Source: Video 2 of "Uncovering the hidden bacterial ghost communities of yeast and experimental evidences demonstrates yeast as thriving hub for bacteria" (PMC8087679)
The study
The authors isolated yeasts from soils, fruits and other sources in India, purified them in medium with chloramphenicol, and asked whether bacteria are associated with these cultures, using staining, 16S rRNA gene sequencing, in situ hybridisation, isolation of bacteria and co-culture.

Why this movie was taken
It belongs to the early microscopy, made to examine the contents of yeast cells with fluorescent stains. It is a confocal time lapse (Zeiss LSM880, total magnification 630X) of Candida tropicalis; no added bacteria are mentioned, and the strain is not stated. Cells were washed, incubated with Texas Red-conjugated wheat germ agglutinin for 15 min, washed, then incubated with DAPI and SYTOX for 15 min (ViaGram kit). The authors assign DAPI/SYTOX signal to yeast nucleus and mitochondria, and use Texas Red (red) to look for bacteria-like bodies. The paper does not fully explain the display colours, including the blue background. One panel, 80 frames; no clock or scale bar is visible, and the frame interval is not given.

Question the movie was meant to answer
What stained structures are seen in the yeast cells, in which colours, and do they change over time?

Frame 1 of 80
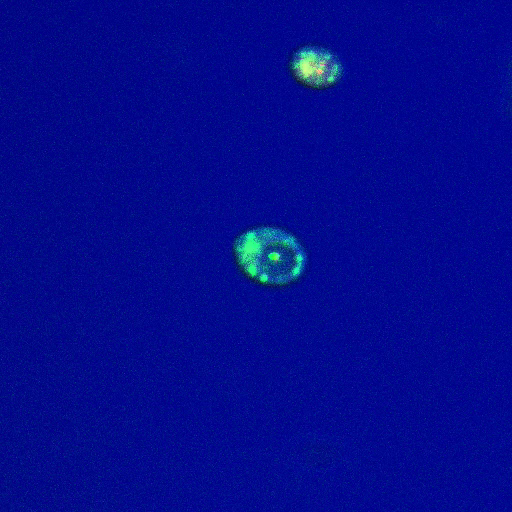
Two unbudded *Candida tropicalis* cells are caught in optical section. A yeast of this kind packs a nucleus, mitochondria carrying their own DNA, and an acidic storage and degradative vacuole inside a chitin-containing wall. DAPI enters cells and binds DNA, whereas SYTOX normally needs a leaky membrane. Wheat germ agglutinin binds N-acetylglucosamine polymers, including bacterial peptidoglycan but also yeast chitin, and should not readily cross an intact plasma membrane. The movie asks whether any stained body behaves differently from the yeast's own organelles.

In the larger cell, a weakly stained compartment is almost certainly the vacuole: the background layer looks like a transmitted-light view, and there the compartment is a sharply bounded, smooth disc. It confines the cytoplasm to a rim. The large DAPI/SYTOX mass pressed to one side is probably the nucleus, and the smaller peripheral spots fit mitochondrial DNA. A compact, light-refracting body lies within the vacuole, with a slight Texas Red contribution. It could be a bacterium, but also a polyphosphate granule, which DAPI can stain [PMC7203516], or an autophagic body; one frame cannot separate these or show whether it moves.

The smaller cell has more diffuse stain and stronger Texas Red signal in its interior, with no clear vacuole. It may be more permeable or sectioned at another level; spectral overlap or autofluorescence could also contribute.

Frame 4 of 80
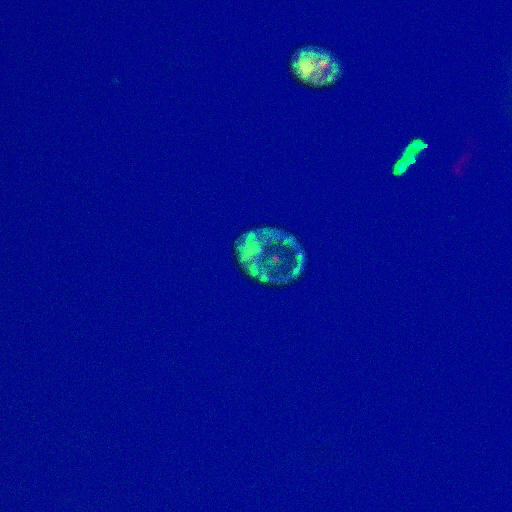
The compact body in the larger yeast moves freely inside the vacuole. It shifts from near the centre to one side, then to the opposite side, while the nucleus and peripheral spots stay put. Small granules in watery vacuolar sap are known to jiggle by Brownian motion, so this mobility fits a polyphosphate granule or autophagic body as well as a bacterium; three steps cannot show self-propulsion. Now its DAPI/SYTOX signal is nearly gone from the vacuole and a faint Texas Red spot remains, probably because the body moved out of focus between channel scans rather than losing its DNA stain.

A strongly stained, rod-like object also appears in the medium, roughly bacterium-sized. Its faint, displaced Texas Red copy suggests that it drifted between scans. It may be a free bacterium or debris, but no yeast is seen releasing it. In the smaller cell, the Texas Red focus shifts only slightly.

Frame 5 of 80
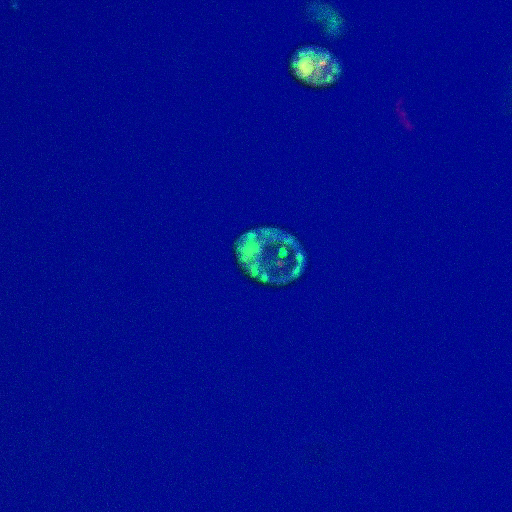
The compact body in the larger yeast has kept its DNA-dye stain: its strong DAPI/SYTOX focus is back inside the vacuole, now nearer the upper rim. This supports the idea that it had only left the optical section. A weak Texas Red spot lies just beside it rather than on top. Transmitted light shows one refractile body, at the DAPI/SYTOX site and none at the Texas Red site, so one body moved between channel scans is more likely than two, although a second body too faint to refract light cannot be excluded. The nucleus and peripheral spots hold their places, as expected for organelles confined to cytoplasm.

The free rod is gone from its former place. A slender Texas Red trace now lies nearer the smaller yeast, tilted the other way, and a blurred DAPI/SYTOX patch appears beyond that cell. These may be one object that tumbled and travelled between scans, or two. Swimming and drift both remain possible.

The smaller cell's Texas Red focus lies beside a narrow, weakly stained pocket next to its probable nuclear mass. The pocket lacks the smooth, sharply bounded outline that the larger cell's vacuole has in transmitted light, so whether it is a vacuole stays open.

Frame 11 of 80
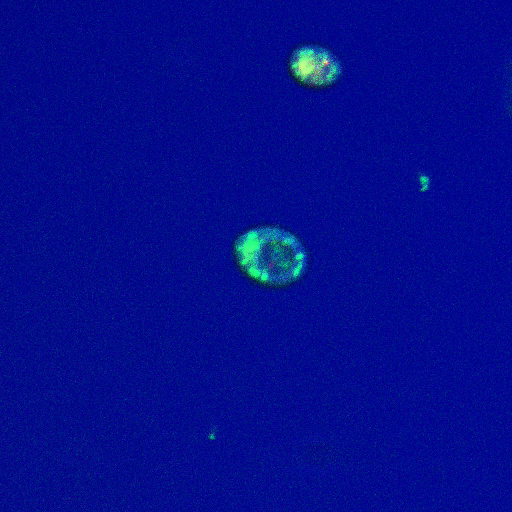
The vacuole of the larger yeast still confines a wandering body. The body approached the nuclear side, crossed to the lower rim, returned toward the centre and went back down, never crossing into the cytoplasm. This back-and-forth without a lasting direction fits Brownian motion in fluid sap, though weak self-propulsion is not excluded. Its compact DAPI/SYTOX focus is now replaced by faint speckle, with a small Texas Red spot lower in the vacuole. As its stain recovered after a similar fading before, it has probably left the optical section again; one body moving between scans or two differently stained bodies remain possible.

The nuclear mass and peripheral spots hold their positions, as does the smaller cell's Texas Red focus apart from slight shifts, suggesting that it is tethered or crowded.

Free DAPI/SYTOX-stained objects appeared briefly at scattered sites; two are now present, so the medium holds several bacteria or debris particles. None is seen leaving a yeast.

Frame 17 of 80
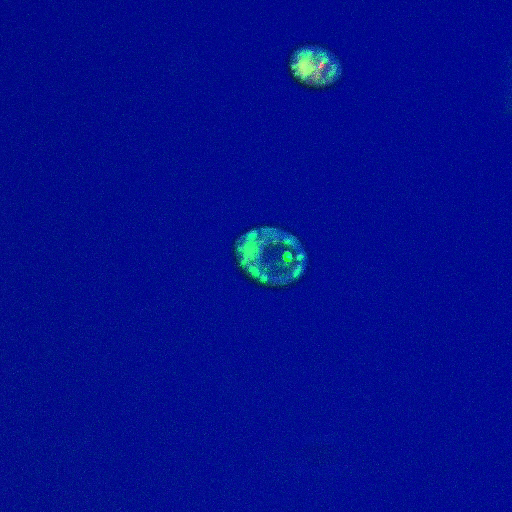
The wandering body in the larger yeast has come back into the optical section with its DAPI/SYTOX stain intact, which confirms that the last fading was not loss of dye. It is still held by the vacuole: it moved up, down near the lower rim, up again, and now sits against the side away from the nucleus. Such reversals with no net course again fit thermal jostling in fluid sap.

Its outline alternates between round and elongated, so it may be a tumbling, non-spherical particle, or be smeared by moving during the scan. In transmitted light the body switches between dark and bright, dark now and bright a few frames ago. A small refractile particle does this as it rises and sinks through focus, so its varying appearance reports depth rather than a different dye, and gives no evidence for polyphosphate. A Texas Red spot lay on the body, then beside it two frames later; only one refractile body is seen, so movement between channel scans explains this better than a second body.

The smaller cell's Texas Red focus only wobbles locally. The free particles have left the section.

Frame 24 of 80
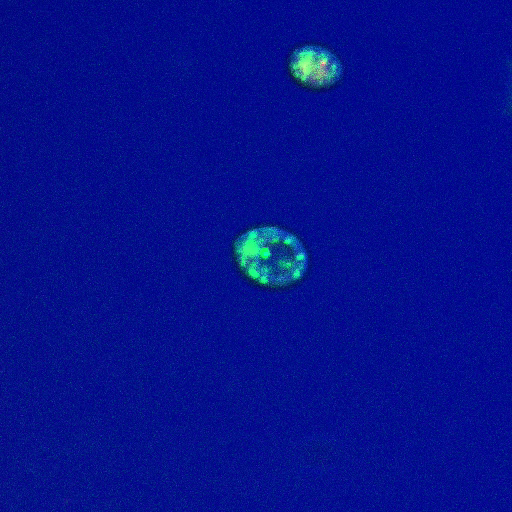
The vacuole's wandering body has crossed the larger yeast. It rose along the side away from the nucleus, passed beneath the upper rim, and now sits at the vacuole's nuclear edge, shifting only slightly over the latest frames. This slowing could reflect drag or weak sticking at the vacuolar membrane, or simply chance; it is not evidence of docking. Although the body nearly touches the nuclear mass, nothing shows it entering the cytoplasm.

A dimmer DAPI/SYTOX patch on the opposite, lower side of the vacuole has become clearer and stays put while the body moves, and small spots under the upper rim have sharpened too. The cell's outline in transmitted light is changing as well, so a slow shift of focus is probably bringing fixed structures into section. The patch is probably mitochondrial DNA in cytoplasm just above or below the vacuole, though a second, less mobile inclusion is possible.

Texas Red lay at the body's flank while it moved along the far side, and overlapped it for three frames as it neared and reached the nuclear edge, which favours one body carrying both signals. The smaller cell's Texas Red focus remains local, and free particles only pass briefly through the section.

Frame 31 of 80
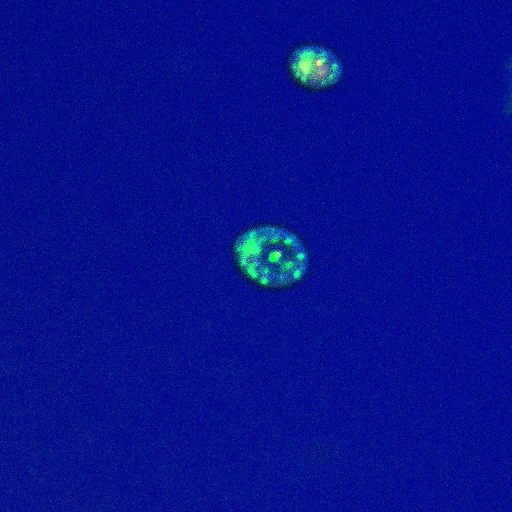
The body has left the vacuole's nuclear edge, so its pause there was temporary contact or chance rather than lasting attachment. It lingered for two more frames, then moved to the lower side, along the side away from the nucleus, back along the bottom and into the centre. These reversals inside the vacuole still fit Brownian motion. The dimmer patch kept its place as the body passed over or beside it, which favours mitochondrial DNA outside the sap over a second free inclusion.

The body's Texas Red signal overlaps it when it barely moves, but lies below it, then above it, at other moments. One body carrying both signals and shifting between channel scans now seems more likely than two. The equally bright nuclear mass also gives Texas Red signal, but it is diffuse and about half as strong as the body's spot. Some dye overlap is therefore likely, though it does not readily explain the whole spot; bound lectin or autofluorescence remains possible, and neither proves a bacterium.

The smaller yeast's Texas Red focus still only wobbles.

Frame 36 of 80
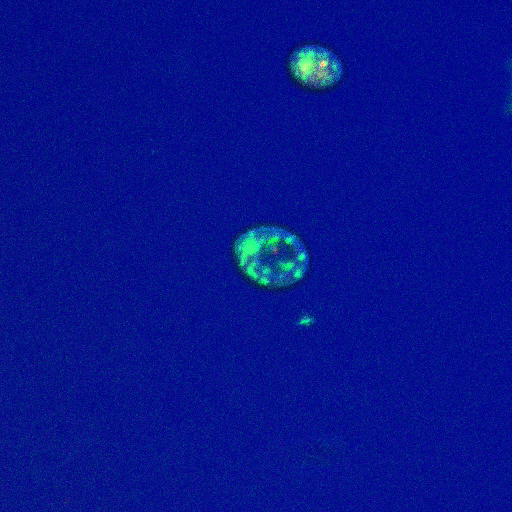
The wandering body keeps diffusing through the larger yeast's vacuole, then slips out of focus. It moved from the centre to the nuclear edge and on to the upper rim, and its DAPI/SYTOX focus then gave way to faint haze. In transmitted light a blurred body can still be followed, first low on the far side, then under the upper rim, and now as a small spot in the upper nuclear part of the vacuole with faint Texas Red beside it. This and the earlier recoveries of the stain make dye loss unlikely.

While the body was in view, Texas Red lay well away from it, first across the vacuole and then below it. These gaps resemble the body's frame-to-frame steps, and transmitted light shows no second refractile body at either place, so one body moving between channel scans still fits better than two.

A stained rod-like particle now lies just outside this yeast. It is tempting to read this as escape, but no passage through membrane or wall is seen, and a similar particle was in the medium, far from the cell, one frame earlier. Free drift or swimming explains it better.

The smaller cell's Texas Red focus and both nuclear masses hold their places.

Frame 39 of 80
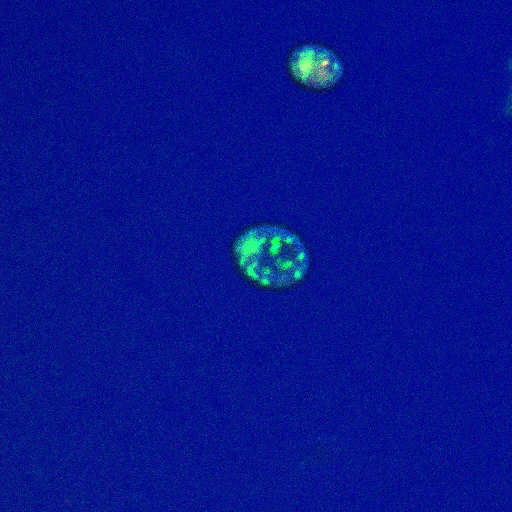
The wandering body is back in the section of the larger yeast's vacuole, with its DAPI/SYTOX stain retained once more. It first reappeared low in the vacuole, over the fixed dimmer patch, as a broad image broken by dark lines. The body was probably moving while it was being scanned, so its apparent size and shape there are unreliable. It then jumped to the upper rim and stayed close to it. Its elongated outline now may partly come from overlap with a fixed, probably mitochondrial, spot there.

Texas Red lay to one side of the body, then on the nuclear side of the vacuole, and is now not evident although the body has barely moved. Transmitted light still shows only one moving body, so two bodies are not favoured, but the Texas Red signal is too intermittent to be a strong, steady label of it.

The free particle beside this yeast is followed one frame later by a similar one far on its other side. With the one seen before, these three positions lie on a nearly straight line with almost equal steps of about two and a half yeast lengths. If they are one particle, it passed the yeast by flow or swimming and did not come out of it. The smaller cell's Texas Red focus stays local.

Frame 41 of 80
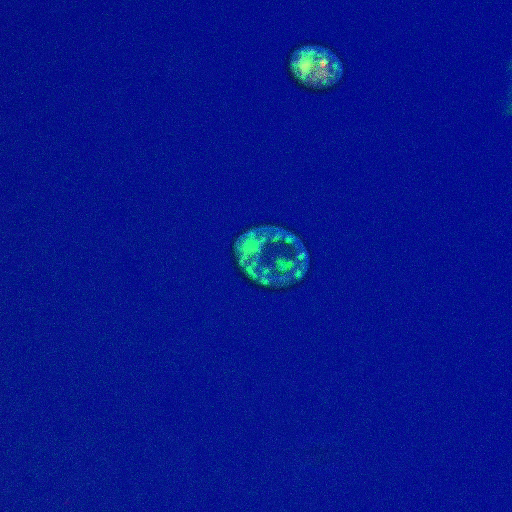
The wandering body has left the upper rim and crossed the larger yeast's vacuole to the lower side, away from the nucleus, so its stay at the rim was another brief contact. It covered most of that distance in one frame, then shifted only slightly. A small DAPI/SYTOX spot stays behind at the rim, which supports my guess that the body's elongated outline there included a fixed spot, probably mitochondrial DNA.

The body now probably lies over or under the dimmer fixed patch, because the combined signal is larger and stronger than the patch alone. Passing so close to the patch without displacing it fits a loose particle in sap beside an organelle outside the vacuole, though the two are not resolved now.

Texas Red appeared faintly on the body's nuclear side during the crossing and is not evident now, so one or two bodies remain possible. The smaller cell's Texas Red focus again shifts only locally.

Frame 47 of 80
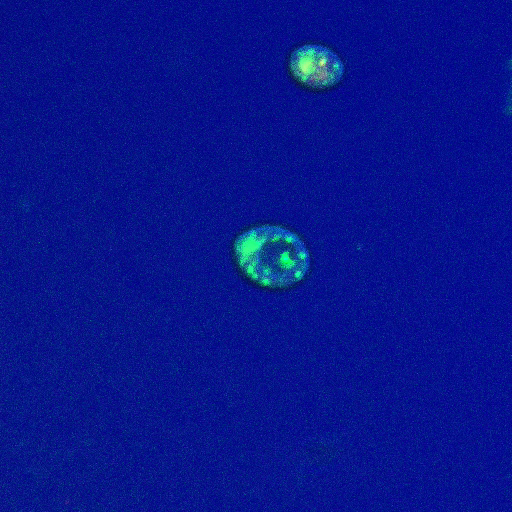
The wandering body keeps diffusing through the larger yeast's vacuole, with steps of up to about 60% of the vacuole's width. From the lower patch it jumped to the lower nuclear side, across to the upper side away from the nucleus, back to the nuclear edge, along under the upper rim, and down toward the patch again. Such reversals still fit Brownian motion in sap, but with steps this large the frames no longer resolve its path, so a short self-propelled run would also look like a jump. As the body left, the dimmer patch stayed behind, confirming that the stronger combined signal earlier was overlap. Their signals now merge again into a hooked outline, so that shape is not evidence of growth or division.

When the body sat at the nuclear edge, faint Texas Red lay across the vacuole, close to where the body had been one frame earlier. That match supports one body moving between channel scans, but a single coincidence cannot exclude a second body.

The nuclear masses stay put, and the smaller cell's Texas Red focus only wobbles, probably because it is tethered or crowded.

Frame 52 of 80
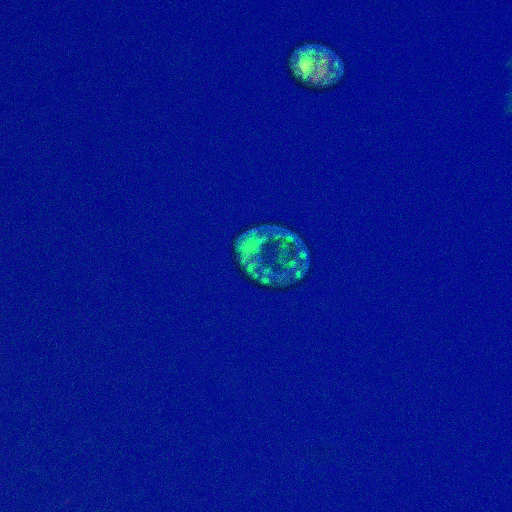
The wandering body is also moving through the depth of the larger yeast's vacuole, so the sap lets it diffuse in three dimensions. Its DAPI/SYTOX signal alternates between a compact focus and a broader, weaker haze: haze low in the vacuole, a sharp body near the upper nuclear side, haze near the centre, a sharp body at the lower nuclear side, and now haze in the upper part away from the nucleus. Two quick recoveries argue against dye loss or disintegration, and the haze is probably the same body just above or below focus.

A clear Texas Red spot lay at the body's margin only the first time it sharpened; the second time it was barely above background, and about as much lay within the first haze. Texas Red therefore does not simply follow the body's sharpness, and it does not identify the body as bacterial.

The fixed patch and nuclear mass hold their places. The smaller cell's Texas Red focus dims and returns, and is now weak; slight movement in depth or bleaching could explain that. A rod-like particle passed briefly through the medium, away from both yeasts.

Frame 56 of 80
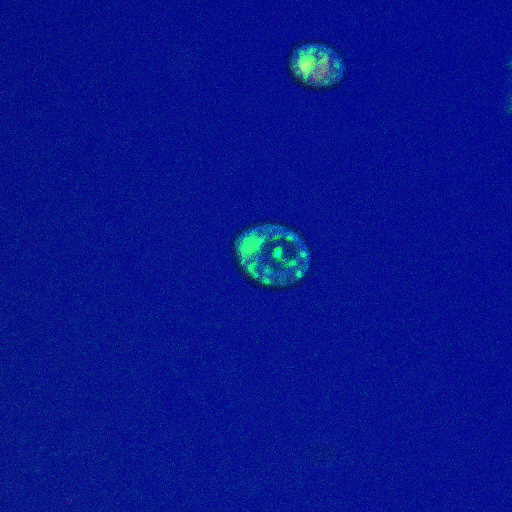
The larger yeast's vacuole again brings its wandering body back into the optical section with its stain intact, so the haze was most likely the same body out of focus. The haze first shifted down toward the fixed patch; the body then sharpened at the nuclear edge, moved to the upper rim and now sits near the centre. These reversing steps still look like diffusion in sap.

When the body was at the rim, a Texas Red spot lay well below it on the nuclear side, near where the body had been one frame earlier. Transmitted light shows no second body at that spot, so one body moving between channel scans explains it best. The lack of clear Texas Red when the body was sharp just before and now still argues against strong, steady labelling. In transmitted light the body was dark at the nuclear edge and is bright now, as expected for a refractile particle crossing the focal plane, so this change again says nothing about its chemistry.

The peripheral spots and the smaller cell's Texas Red focus stay local.

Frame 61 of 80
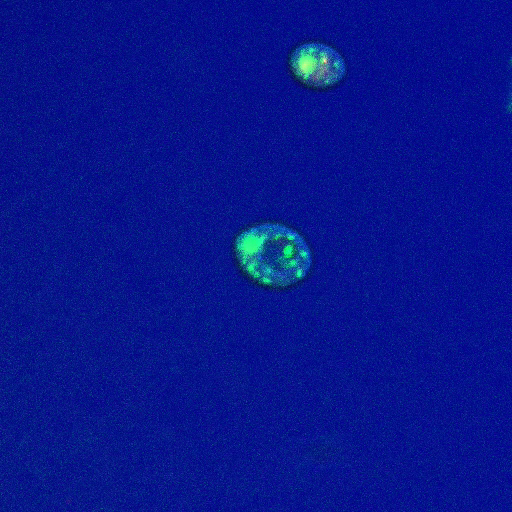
The vacuole of the larger yeast still lets its body diffuse in all directions, including depth, and still holds it in. From the centre, the body blurred into a haze below the upper rim, partly sharpened toward the nuclear edge, and came into crisp focus on the side away from the nucleus. It then returned to the centre and is now back on that far side. This back-and-forth shows no lasting course, as expected for a passive granule, although a non-swimming bacterium would move the same way.

A faint Texas Red speck appeared once, well below the body near the vacuole's lower nuclear edge, and none is clear over the next three frames with the body sharply in focus. Strong, stable lectin labelling of this body is therefore unlikely, and the speck could be separate.

In the smaller cell, the Texas Red focus brightens, fades and returns at nearly the same place, which fits a tethered or crowded structure rocking through focus. The nuclear masses and peripheral spots remain fixed.

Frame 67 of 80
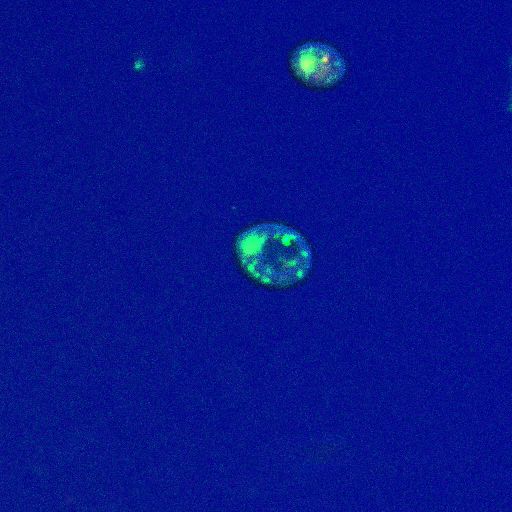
The larger yeast's vacuole still holds a body that moves without lasting direction, while a free particle outside seems to travel along a course. The body crossed to the nuclear edge, slipped to the lower vacuole, rose to the centre, blurred on the far side and now lies at the upper rim. Its lobed outline there probably includes the fixed rim spot, so it is not evidence of division.

Texas Red lay at the body's margin when it was near the centre, and stayed close to that place one frame later as the DAPI/SYTOX signal moved aside. Movement between channel scans or a second body could explain this.

In the medium, stained objects in four successive frames line up on a gently curving path from afar, past this yeast and onward. If they are one particle, swimming or flow fits better than pure Brownian motion, and it approached the yeast rather than emerging from it. The smaller cell's Texas Red focus stays local.

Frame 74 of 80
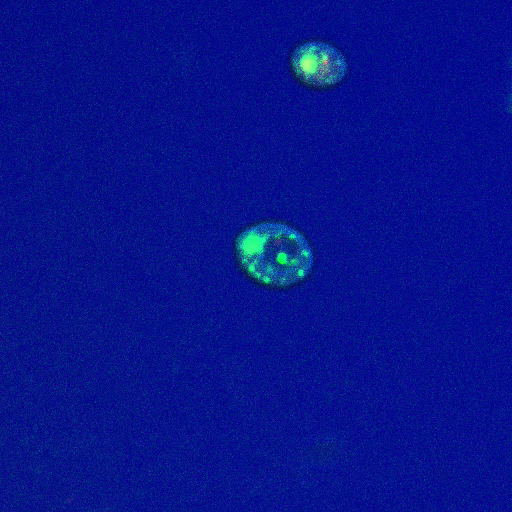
The larger yeast's vacuole keeps its body in free, confined motion. The body left the upper rim for the side away from the nucleus, then touched the nuclear edge and later moved among nearby positions in the lower centre, where it is now compact and round. The rim spot stayed behind, confirming that the lobed outline was overlap rather than division.

Once, a clear Texas Red spot lay in the lower centre, near the body's position one frame earlier, with no refractile body there in transmitted light; this fits one body moving between channel scans. A similar match on the far side, when the body reached the nuclear edge, was barely above background and carries little weight. Now faint Texas Red lies above the body, away from its last position, so a second body is still possible.

Two jagged particles shared one frame in the medium, making my single-swimmer track less secure; then the medium largely cleared. In the smaller cell, the Texas Red focus flickers beside a fixed DAPI/SYTOX spot, still consistent with a tethered or crowded structure.

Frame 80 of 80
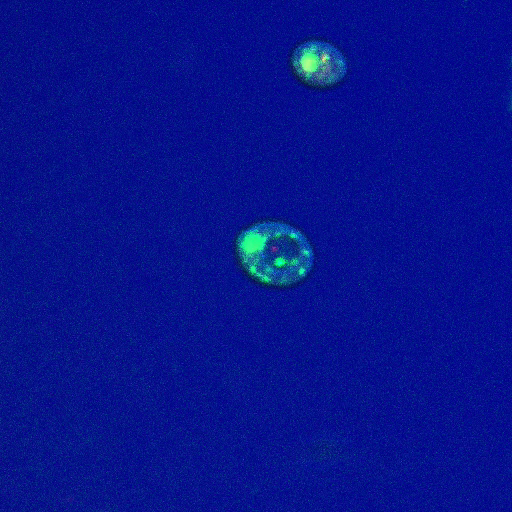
The larger yeast's vacuole keeps its stained body mobile to the end, with no exit, division or lasting docking. The body went from the lower centre to the upper nuclear edge, back down, to the upper rim, down again, to the lower nuclear edge and finally beside the fixed patch. These reversals fit diffusion in sap, but the body nearly randomises its place between frames, so weak swimming would look much the same.

Texas Red twice lay near where the body had been one frame earlier, but twice, including now on the nuclear side, it was about a third of the vacuole's width or more from that place. Transmitted light shows only one moving body. One doubly stained body caught between channel scans is therefore still favoured, but these last frames do not prove it.

The peripheral spots kept their places, as expected for mitochondrial DNA. Both probable nuclei also stayed in place, but they are now rounder and more sharply bounded than early on; they also look clearer in transmitted light, so a slow focus shift may contribute alongside dye entry or chromatin compaction. The smaller cell's Texas Red focus brightened again beside its DAPI/SYTOX spot, still probably tethered. Neither yeast visibly budded. Motion and stain alone cannot distinguish a bacterium from a polyphosphate granule or autophagic body.

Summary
Each *Candida tropicalis* cell confines DNA to a probable nucleus and mitochondria; in the larger one a clear, sharply bounded vacuole encloses fluid sap. There a refractile body stained by DAPI/SYTOX wanders inside the vacuole. It is central in frame 1, on the side away from the nucleus in frame 17, at the upper rim in frame 39, central in frame 56 and beside a fixed patch in frame 80. Its steps, typically over a quarter and at most about 60% of the vacuole's width, its reversals and its passages through focus fit Brownian motion. Its place is nearly randomised between frames, however, so weak self-propulsion cannot be excluded. Its stain returned after each fading (such as frames 4-5 and 52-56), and no exit, division or lasting attachment was seen. The peripheral spots largely kept their places, as expected for mitochondrial DNA in cytoplasm. The smaller yeast holds a Texas Red focus that flickers and shifts only locally, probably because it is tethered or crowded, while the diffuse Texas Red around it falls by about a third, through bleaching or focus drift. Rod-like particles crossed the medium, some along nearly straight paths (frames 35-37), but none was seen leaving a yeast. The frame interval is unknown, so no speed can be given.

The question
Partly answered. DAPI/SYTOX marks the probable nuclei, mitochondrial spots and the wandering vacuolar body, displayed green to yellow-green. Texas Red marks a red-to-orange focus in the smaller yeast and brief, faint red spots in the larger yeast's vacuole, clear in a little under half of the frames. The blue layer looks like a transmitted-light image rather than a stain: it shows cell rims, the vacuole and the refractile body, which turns dark or bright as it crosses focus. The main change is the body's position (frames 1, 17, 39, 56, 80); apparent losses of stain look like movement out of focus. Texas Red often lies apart from the body, as in frame 80, but transmitted light shows only one moving body, so one body moving between channel scans is favoured over two. The movie does not show that either structure is bacterial: polyphosphate, autophagic material, dye overlap, autofluorescence and lectin-bound yeast chitin remain alternatives. In the paper's other movies, bodies in several vacuoles and a body labelled as mCherry-tagged *P. stutzeri* move in a similar way, so motion alone does not identify it.

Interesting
First, Texas Red in the larger yeast's vacuole lies closer to the body's position in the same or the preceding frame (about 27-28% of the vacuole's width on average) than to its position in distant frames (about a third). A free rod in frame 4 likewise has a displaced Texas Red copy with no transmitted-light image. This could mean one doubly stained body caught at different moments; confidence is moderate, because the difference is small and chance matches are easy. Simultaneous channel detection with single-stain controls would test it; a vacuolar membrane dye, bacterial in situ hybridisation and a polyphosphate-deficient strain would help identify the body.

Second, both probable nuclei look rounder and more sharply bounded in frame 80 than in frame 1. They also become clearer in transmitted light, and fixed spots come into view along the vacuole, so focus drift probably contributes; progressive dye entry or chromatin compaction under stress or light could add to it. I am fairly sure of the change but not of its cause. Z-stacks with a tagged histone, a viability assay and unilluminated controls would separate these.

Third, the smaller yeast's Texas Red focus stays local while the larger yeast's body roams. The smaller yeast shows no clear vacuole, so its focus may be tethered, or held in crowded cytoplasm; confidence is moderate. Vacuolar and endosomal markers, competition with free N-acetylglucosamine oligomers and unstained controls would test its location and lectin specificity.

